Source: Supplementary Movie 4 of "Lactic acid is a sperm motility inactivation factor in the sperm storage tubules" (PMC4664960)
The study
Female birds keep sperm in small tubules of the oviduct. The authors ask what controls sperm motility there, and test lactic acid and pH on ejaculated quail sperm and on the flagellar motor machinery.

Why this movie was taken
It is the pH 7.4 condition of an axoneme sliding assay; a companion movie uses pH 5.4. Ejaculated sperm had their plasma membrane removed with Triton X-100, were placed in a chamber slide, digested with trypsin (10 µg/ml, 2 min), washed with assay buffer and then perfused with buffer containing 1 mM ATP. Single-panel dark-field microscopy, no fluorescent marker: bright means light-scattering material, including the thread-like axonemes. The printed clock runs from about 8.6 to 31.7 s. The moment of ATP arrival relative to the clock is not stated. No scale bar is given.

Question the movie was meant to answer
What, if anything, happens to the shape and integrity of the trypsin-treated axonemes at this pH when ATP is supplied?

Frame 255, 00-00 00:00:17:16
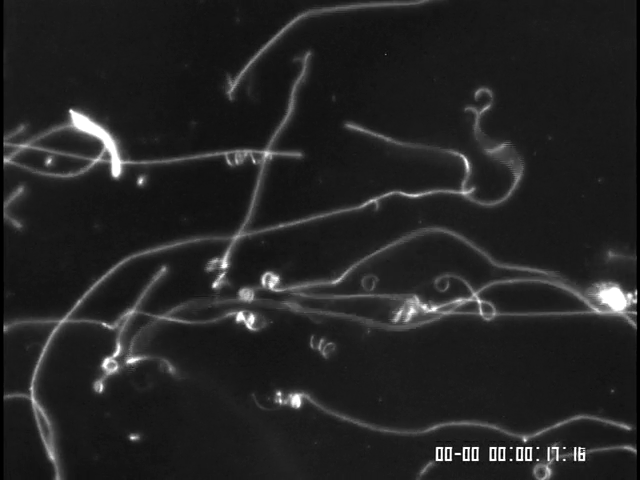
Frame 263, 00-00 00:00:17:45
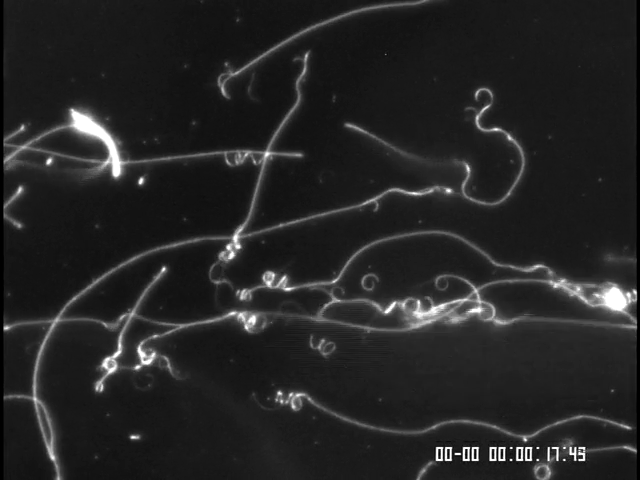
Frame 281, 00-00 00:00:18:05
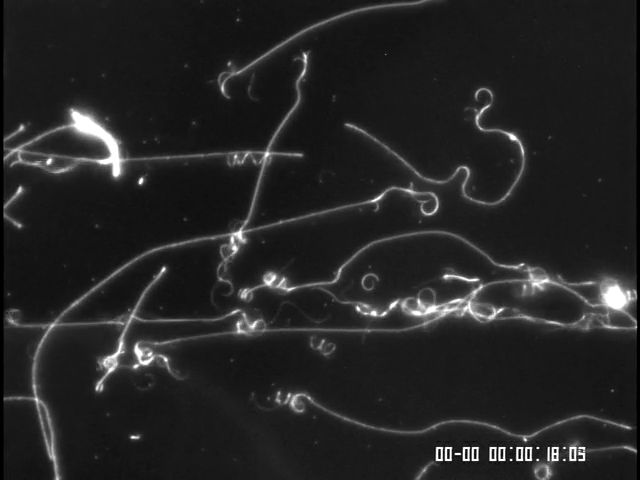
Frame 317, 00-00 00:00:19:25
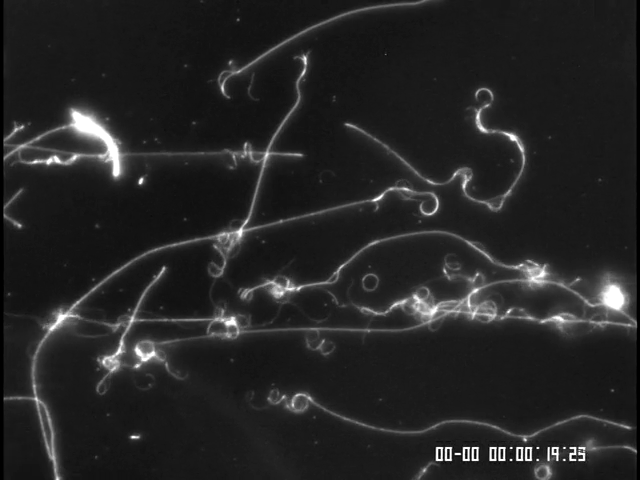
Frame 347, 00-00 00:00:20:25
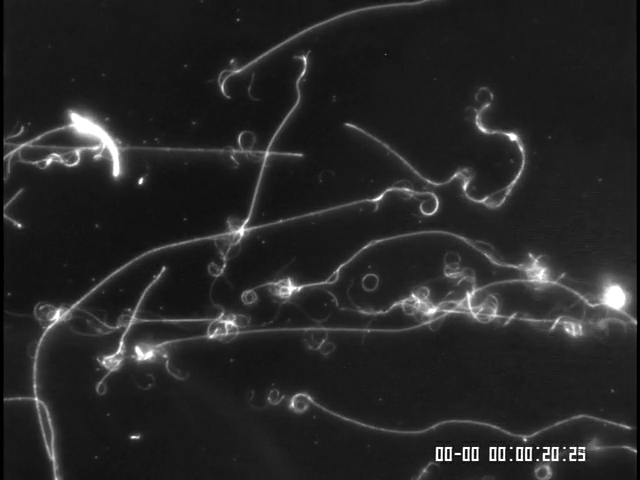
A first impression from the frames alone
The arch bends strongly first and splits lengthwise only several seconds later. Seen: the axoneme bows into a high smooth arch by about frame 257, remains largely one shaft, gains small side loops near its shoulder, then parts into a straighter and a looping strand at about frames 474-493. Known: sliding resisted by links produces bending. Inference: links may have survived at first, converting sliding to curvature, and later failed under strain. This would show the bend-to-split transition in one axoneme. Drag or end displacement could also have made the arch.

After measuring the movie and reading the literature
Arched sperm tail swept, then splits seconds later
During an ATP wash, one quail sperm tail core moved into an arch while other filaments across the field also moved, held that shape for about seven seconds, then split at its crown with a straight strand across the inside; fluid flow probably made the arch, but this was not tested directly.

Trypsin cuts the links holding an axoneme's doublet microtubules together; given ATP, dynein slides the doublets until the shaft falls apart. The first reader saw one axoneme arch and split only later, and read this as sliding turned first into bending and then, as links failed, into separation. The tests that would decide this (an ATP-free wash, dynein inhibition, a trypsin series) are not available, and the one that could be run, whether splitting follows curvature, gave nothing (rho -0.02).

The sequence itself is largely there, in 1 of 6 bent axonemes followed. The arch rises over about 0.3 s (frames 251-259), stays within a pixel to frame 471, then its crown opens, an inner strand moving 13 px inward by frame 493. That is about 7.2 s. Loops near the feet and shoulders begin much earlier, from about frames 280-391.

The cause of the arch is where the reading weakens. The field is still until frame 207, when filaments across it jump together. From then the strand already bows, out of focus, mostly 15-29 px wide against 4-6 px later. The second rise is again field-wide. At pH 5.4 a defocused axoneme is also moved into an arc and stays single (1 of 1). So a curve like this need not mean vigorous sliding. I favour flow and settling (about 65%). Against that, coiling starts in the same second, movements diverge after frame 253, and the projected length grows by about 20 px.

The late split happens in a quiet field and lasts to the end. A straight strand lies on the concave side while others loop outside. The arch scatters light like one axoneme, not two, though brightness is an uncertain guide. I infer ordinary sliding disintegration; forces were not measured. The S-shaped axoneme repeats the inner chord at one corner, but its hairpin frays without one. Four of 6 bent axonemes never split along the bend, and a nearly straight one falls apart.

The paper plots only the percentage of sliding axonemes. Sliding disintegration over seconds, with loops and after beating, is described in bull and sea urchin sperm (PMC4749303). What remains is one more case of known behaviour, and a caution: in this assay a bend should not be read as sliding until perfusion is controlled.

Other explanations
(a) First reader's version: sliding against surviving links bent the shaft, then links failed (about 20%). For: order of events, ATP at pH 7.4, coiling in the same second, possible length gain. Against: earlier out-of-focus bow, field-wide movement, shape frozen for about 7 s, similar arc at pH 5.4. The reader's own test, splitting where curvature peaked, came out null: Spearman rho -0.02, p 0.93 (19 bins); interior -0.17, p 0.52. It is weak because bins are not independent and curvature is noisy at the feet.
(b) Two axonemes lying together that come apart (about 10%). Against: integrated scatter 279, versus 310 and 373 for two other shafts, not double. Not decisive, as dark-field intensity varies with depth and angle.
(c) Flow pulled the strands apart at 471-493 (under 5%): no field-wide movement then.
(d) Focus or flash artefact for the split (under 2%): strands stay sharp and apart to frame 691.
The percentages under best explanation and here overlap where they concern different steps.

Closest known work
Nearest, opened (passages): PMC4749303. Bull sperm models beat, stop, then disintegrate by sliding, with extruded fibres forming loops; sea urchin axonemes with elastase take several seconds to fall apart, one still beating in the first frame. Same: bending activity before sliding disintegration, seconds-long course, loops. Different: active beating, other species. What is left as new is only the held arch in a quail axoneme whose crown opens with an inner chord (1 axoneme).
Also opened (passages):
- PMC4664960, the source: the same movie, reported as percentage sliding.
- PMC8048621, review: bundles leave first and later break into doublets; tension and compression on doublets; transverse force in the geometric clutch model. Fits a taut bundle leaving a bend; no held-arch chord in the passages read.
- PMC6249098, review: small interdoublet spacing changes in bent regions; ultrastructure, no disintegration.
Not opened: Satir & Matsuoka 1989 and Brokaw 2014, seen only as references in PMC8048621.

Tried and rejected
- Split onset against curvature along the arch: null, low power.
- Automatic centre lines on other axonemes wandered; not used, those axonemes were judged by eye.
- Brightness on lower and bottom-right filaments missed the filament (values about 7-9); not used.
- Optical flow as proof of drag: agrees at 207 and 249-253, diverges later; partial evidence only.
- A splice at 205-207: clock enlarged and found continuous with blended fields.
- Searches gave no avian or held-bend sliding record; open-licence titles and abstracts only.

